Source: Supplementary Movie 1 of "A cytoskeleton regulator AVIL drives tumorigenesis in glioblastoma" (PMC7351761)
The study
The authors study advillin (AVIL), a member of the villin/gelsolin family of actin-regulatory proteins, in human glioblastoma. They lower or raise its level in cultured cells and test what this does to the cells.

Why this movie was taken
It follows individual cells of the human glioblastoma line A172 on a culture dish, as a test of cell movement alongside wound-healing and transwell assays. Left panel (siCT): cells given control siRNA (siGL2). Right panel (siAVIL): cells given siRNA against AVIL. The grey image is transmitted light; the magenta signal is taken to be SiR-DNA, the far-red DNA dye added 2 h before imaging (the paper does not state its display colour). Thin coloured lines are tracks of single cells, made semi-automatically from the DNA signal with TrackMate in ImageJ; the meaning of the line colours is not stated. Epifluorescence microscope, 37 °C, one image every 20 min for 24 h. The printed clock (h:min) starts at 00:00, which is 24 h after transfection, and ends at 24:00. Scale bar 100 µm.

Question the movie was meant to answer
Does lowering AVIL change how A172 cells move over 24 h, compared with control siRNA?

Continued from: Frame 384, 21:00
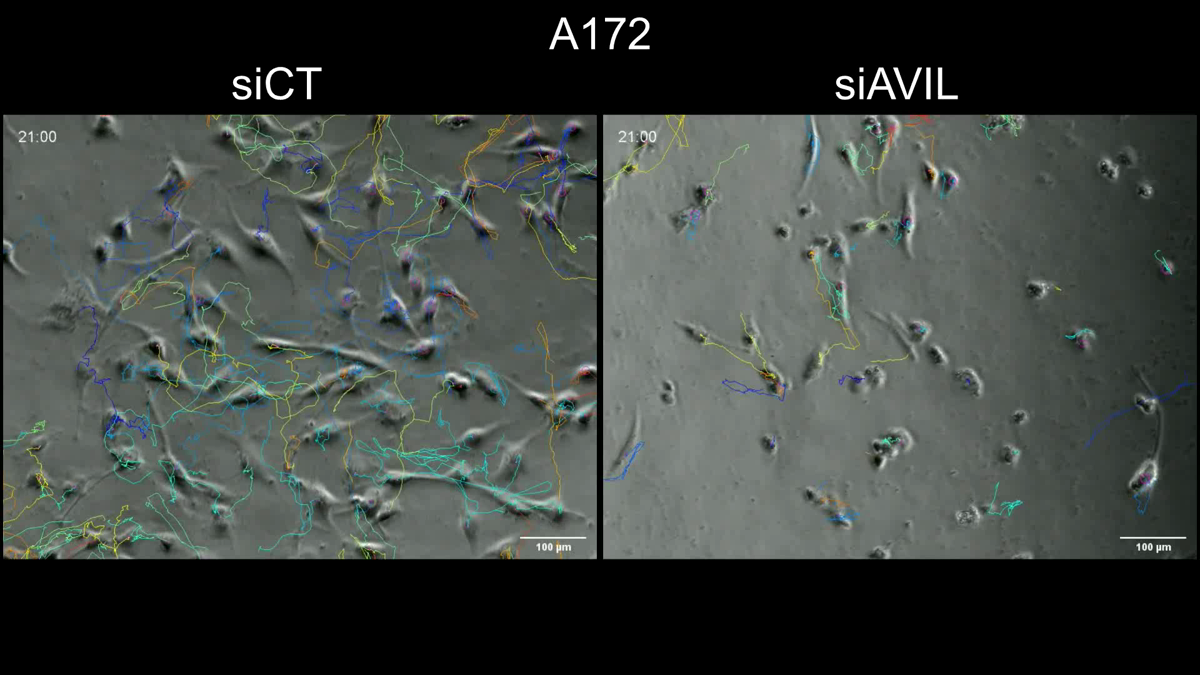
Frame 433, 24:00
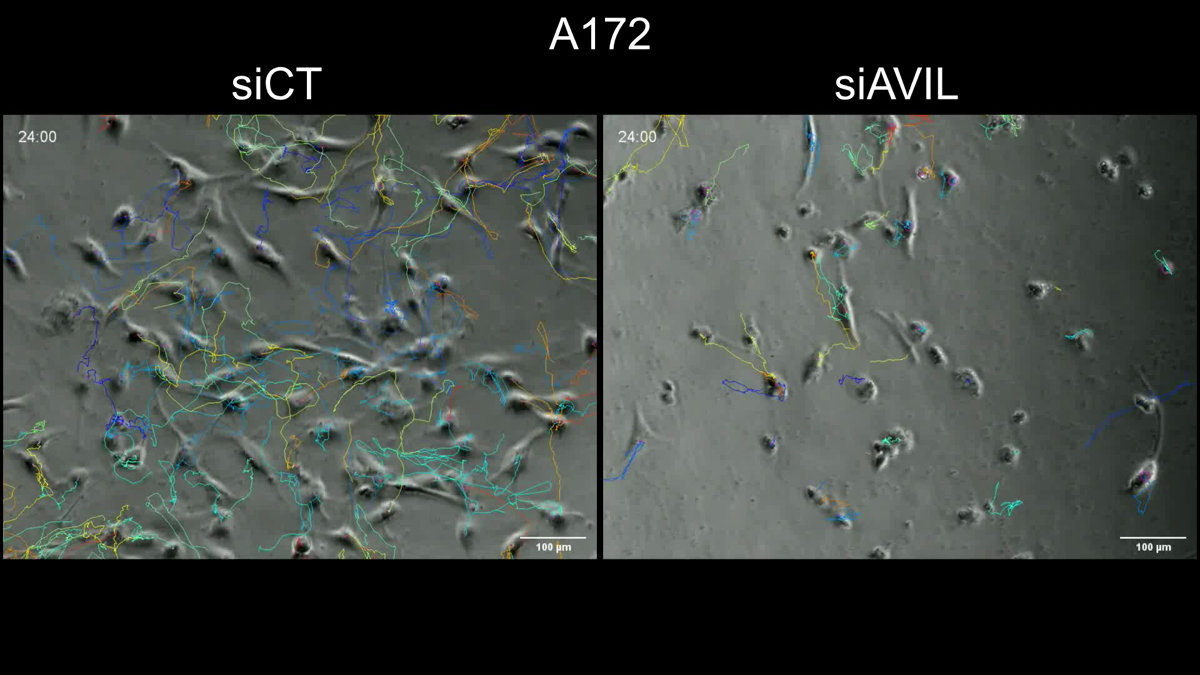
The control cells close the loop from division back to migration: the newly divided daughters lose their bright rims by about 22:00, sit apart by 22:20 to 22:40 and are separate, irregular cells at 24:00, so adhesion and protrusion were rebuilt within a few hours. In the centre, two elongated cells that overlapped pull apart by 22:40, one retreating roughly 30 µm. A lower-edge cell is a bright sphere with SiR-DNA signal from 22:40 to 24:00, probably in mitosis.

The siAVIL lower-central cluster draws into one compact body that neither separates nor re-spreads in over three hours, which favours blebbing and probable death over mitosis. The tailed cell's remnant has not re-spread, and the right-hand cell never releases its process. Collapse continues: an upper spindle cell becomes a bubbly remnant at 22:00, and another upper cell a small, rough round body at 23:20, its fate open.

Over 24 h, siAVIL cells leave only about one sixth as much drawn track as controls, from roughly two thirds as many starting cells, and laid most of it in the first 8 h, though a few still crawl. This fits weakened actin-based traction or rear release, but sparse seeding, cell loss and lingering dead bodies also shorten tracks, and actin itself was not imaged.

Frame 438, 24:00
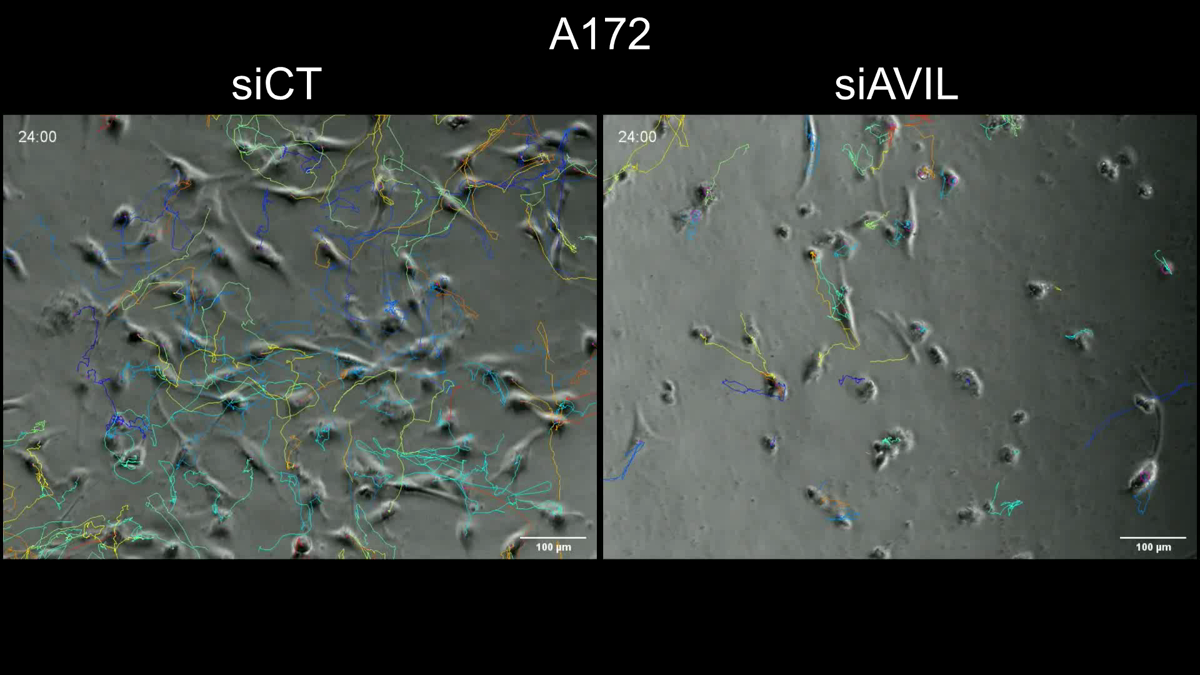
Neither population has advanced, because the clock still reads 24:00 and this is the final time point held on screen; every control and siAVIL cell keeps its outline, nuclear position and track. The stillness is no evidence that crawling, division or blebbing has stopped in either condition.

Some fates therefore stay open. Among control cells, the bright sphere at the lower edge never shows whether it divides. Among siAVIL cells, the small, rough upper cell could be in mitosis, dying or only briefly contracted, and the lumpy lower-central cluster is probably dead, though no viability marker confirms it.

The finished tracks still show control cells ranging further along bent paths, and most siAVIL cells staying near their starting points. Whether advillin loss weakens the actin machinery of crawling directly, or acts through poor survival and adhesion, would need speeds from living, spread cells at matched density, with actin and adhesions imaged.

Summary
A172 glioblastoma cells crawl singly, probably by coupling actin-driven protrusion and adhesion to contraction and rear release. Control cells repeatedly lengthen, shorten and re-aim, so their tracks bend and sometimes reverse, as in one cell by 12:20. They round for mitosis, then re-spread and move again: one diamond-shaped cell was a sphere by 12:40, two bodies at 13:20 and two polarised cells by 15:20.

The siAVIL cells start sparser and more often compact. Some crawl early, covering 80 to 90 µm by 05:00 to 06:00, and at least two divide, at about 01:20 and, after more than 2 h of rounding, 07:20. Others protrude without travelling, or collapse into rough, bubbly bodies, at least four in the first 3 h and more later (around 06:20, 19:00, 20:20 and 22:00). One blebbing upper cell recovered by 10:00, but most collapsed bodies stayed unspread, so death is likely though unproven. Between 16:00 and 24:00 most siAVIL tracks barely grow, while control cells keep migrating and dividing. Knockdown therefore accompanies less travel, and probably poorer adhesion or survival.

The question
Partly. After AVIL knockdown, A172 cells in these fields travel visibly less than controls. At 10:40 control tracks already cross much of the field; by 24:00 they form a dense, winding network about six times as long in total as the siAVIL tracks, from only about one and a half times as many starting cells. Motility is reduced, not abolished, since some siAVIL cells cover 50 to 90 µm. The movie does not show that living cells crawl more slowly: siAVIL cells are sparser from 00:00, several look dead, and fewer are tracked. In rhabdomyosarcoma, silencing AVIL cuts both migration and proliferation and kills cells (PMC10531751), so loss of viability is a real alternative. SiR-DNA can itself cause DNA damage and G2 arrest (PMC5962532), though controls received it too. One field per condition, with no second siRNA or rescue, cannot establish a specific effect. The actin mechanism is not tested.

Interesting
First, the right-hand siAVIL cell keeps a process roughly 90 µm long from about 04:00 to 24:00 while its body barely moves, and a lower-right cell shifts its body 25 µm or so while its tail stays fixed, then collapses at 19:00. Protrusion may be uncoupled from traction or rear release. The observation is clear, the cause speculative and from very few cells. Imaging LifeAct and paxillin with traction-force microscopy, plus siRNA-resistant AVIL, would test it.

Second, siAVIL cells collapse and bleb within 20 to 40 min, clustering in the first 3 h, and one recovers by 10:00. Weak cortex-membrane attachment or excess contraction might precede death in some cells. I am moderately sure of the blebbing, unsure of its link to AVIL. Caspase and membrane-integrity dyes, with myosin or caspase inhibitors, would separate these.

Third, about 60% of the siAVIL track is laid before 08:00 and little after 16:00, whereas control tracks slow less. Protein depletion may deepen with time, or cells may be dying; I am moderately sure of the trend. Speeds of viable cells over time, matched to advillin blots and equal density, would distinguish these.

